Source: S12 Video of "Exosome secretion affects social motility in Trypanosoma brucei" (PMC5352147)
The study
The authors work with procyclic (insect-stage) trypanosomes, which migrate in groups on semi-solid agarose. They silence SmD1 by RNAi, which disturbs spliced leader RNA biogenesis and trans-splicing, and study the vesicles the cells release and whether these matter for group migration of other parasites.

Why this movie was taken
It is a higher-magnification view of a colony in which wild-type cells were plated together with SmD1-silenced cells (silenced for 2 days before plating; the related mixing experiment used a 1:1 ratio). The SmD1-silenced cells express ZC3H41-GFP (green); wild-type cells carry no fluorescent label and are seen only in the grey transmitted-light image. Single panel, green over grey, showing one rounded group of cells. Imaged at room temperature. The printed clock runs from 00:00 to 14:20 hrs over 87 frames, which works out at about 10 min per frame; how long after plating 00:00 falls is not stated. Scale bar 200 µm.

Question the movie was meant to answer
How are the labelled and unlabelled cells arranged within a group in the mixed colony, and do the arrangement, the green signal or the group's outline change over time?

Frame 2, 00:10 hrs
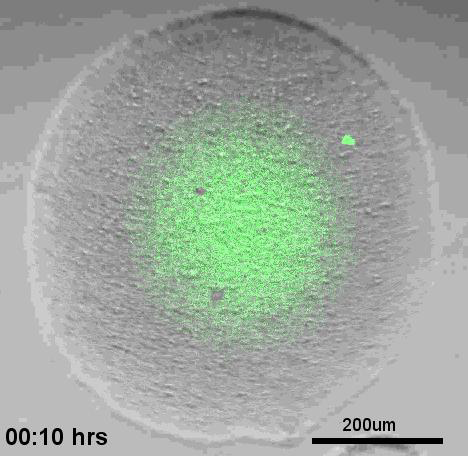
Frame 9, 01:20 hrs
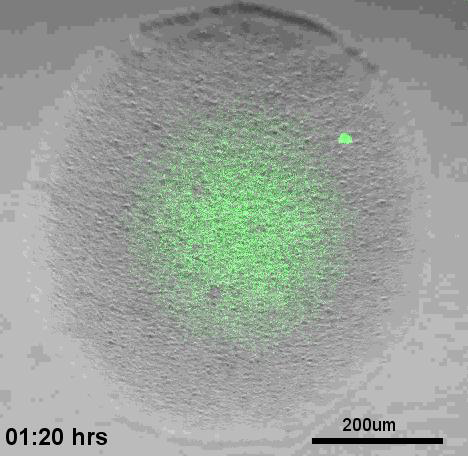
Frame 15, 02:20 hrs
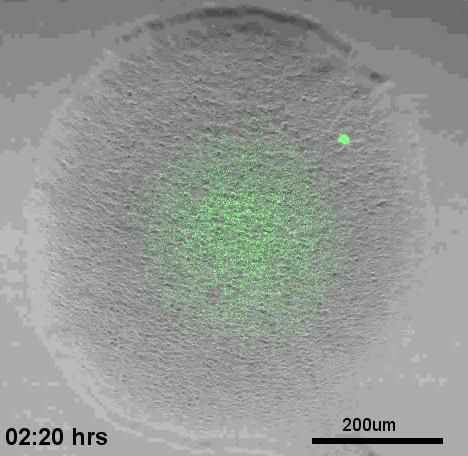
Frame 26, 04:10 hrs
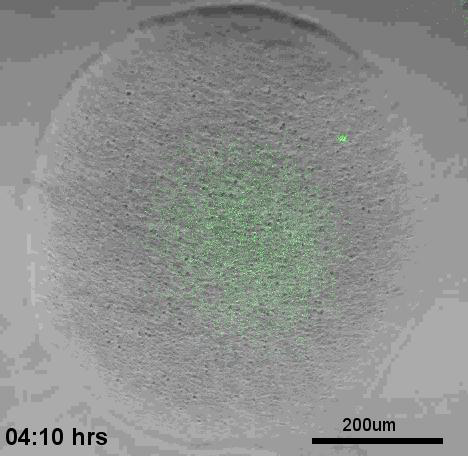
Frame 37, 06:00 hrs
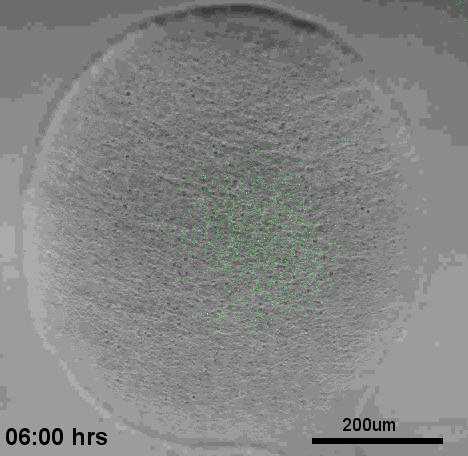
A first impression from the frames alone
Both populations come to rest together after the fusion. Seen: the texture renews before about 02:20, becomes repeatable by about 03:20, and then holds its pattern to 14:20 in core and rim alike. The change follows the neighbour's fusion by about an hour. Inference: a group-wide cause (jamming, film thinning, light damage, oxygen or nutrient shortage, a signal from silenced cells or from the newcomer) fits better than a defect confined to silenced cells. The GFP and border sharpness also change near this time, so a focal plane settling on an immobile lower layer remains a real alternative.

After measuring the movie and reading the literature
A mixed parasite group slows to near stillness
In one group in one movie, the grey surface pattern became much more repeatable between about 2.5 and 3.5 hours, in centre and rim alike, which suggests but does not prove that the cells largely stopped moving; the cause is untested.

What cannot be said comes first. No test here shows that the labelled cells came to rest: GFP grain did not become more repeatable, though it was fading. No video-rate burst, z-stack, unlit group or recovery test exists, so neither arrest nor its cause is demonstrated.

What is seen, in one group of one movie, is a change in grey texture. Swimming trypanosomes should scramble this grain well within ten minutes. With drift removed, rim repeatability sits near 0.5 until frame 14, climbs through frames 16-22 (02:30-03:30) and stays near 0.83; the core follows to about 0.75-0.82. In 150 qualifying patches the midpoint falls at about frames 18-20, and 8 of 8 sectors agree within two frames, with no wave from the fusion side. Codec copying does not explain it. But the group was not freely renewing before: at 00:10 nearly half of the pattern survived an hour. Nor did it hold afterwards: the pattern at 04:10 correlates only about 0.35 with the last frame.

Other movies calibrate this. In 4 of 5 opened, dense-cell texture repeats near chance; in the fifth, S1, silenced cells alone are static throughout. The telling comparison is S11, the same mixture at lower magnification: a ball glides about 600 um, texture renews and displayed green does not fall. Here the group barely moves, core green halves by 01:50, before the change, and a bright spot outside the core also fades. Accumulated excitation light is therefore the leading explanation, at only about 35%.

Several measurements speak against it or leave rivals open. S1 is static without a fluorescence overlay. Outlines blur and later sharpen, and the bare background dims, so an optical change may contribute, although edges sharpen mainly after the texture plateau and texture contrast does not jump. S11 intensities are display-scaled. The fusion preceded the rise by about 40 minutes, once.

One fault matters to users of the movie: frame 1's grey plane probably belongs to the end of the series. It matches frame 85 at 0.80 but frame 2 at 0.22, with late brightness and position. The first still of Fig 12Cb resembles it by eye.

The paper suggests death or killing of the green cells; the passages read do not mention arrest or bleaching. The nearest work opened makes immotile domains in bacterial swarms with UV light; another describes constant motility inside trypanosome projections. What remains new is one trypanosome group with this texture transition: chiefly a caution against reading lost green as selective death.

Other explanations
1. Focus or optical change (about 25%). For: left, lower-left and top outlines blur at f3-25 and sharpen later; dark specks appear about f17 and stay; bare background also dims, 178 to 134, so illumination or the field changes. Against: correlation plateaus by about f22, while left and lower-left edges sharpen mainly at f31-50; relative texture contrast does not rise at the transition (core 0.0726 at f16, 0.0709 at f21, 0.0673 at f26); no one-frame step. No z-stack, so open.
2. Ageing or failure spreading from silenced to wild-type cells (about 20%). For: silenced-only S1 is static. Against: S11, the same mixture, is mobile at all sampled times (to about 13 h); the wild-type rim does not follow the core.
3. Film thinning, jamming, oxygen or nutrient shortage (about 15%). For: group-wide; edges sharpen. Against: groups in S10 and S11 still change outline late in the movies, with texture at chance to about 13 h.
4. Fusion trigger (about 5%). For: precedes the rise by about 40 min. Against: no wave from the contact side; n=1.
5. Codec copying or drift as the whole cause: rejected.

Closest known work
Nearest: PMC6299137 (opened, passages). Same: light turns part of a dense surface swarm immotile. Differs: bacteria, deliberate UV, rapid, reversible by mixing. PMC7987620 (opened, passages): constant active motility of procyclic trypanosomes inside dense projections; no arrest in passages read. PMC8797261 (opened, passages): changes shared by sentinel and test trypanosomes point to imaging toxicity; same logic, microwells. PMC2813273 (opened, passages): groups migrate and merge; no arrest in passages read. PMC9200279 (abstract opening only): swarm-to-biofilm transition in B. subtilis. PMC8718804 (abstract opening only): blue light alters PC3 cell motility. What is left as new: one mixed trypanosome group whose grey texture becomes persistent within about an hour. The light cause is inferred, so its kinship with PMC6299137 is inferred too.

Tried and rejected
Codec copying: rejected. Drift alone: corrected, the rise remains. Fixed camera pattern behind early persistence: unlikely, as the pattern moves with the drift. Wave from the fusion side, or a clear core-to-rim wave: not found. S12 background as static reference: unusable, moving quantisation contours. GFP-grain freezing: no support, limited by fading signal. Spot measurement in a check used too high a threshold and was redone; its summed excess is not strictly monotonic (17.2k, 14.5k, 17.4k, 11.6k, then down to 0). First registration script failed and was rerun.

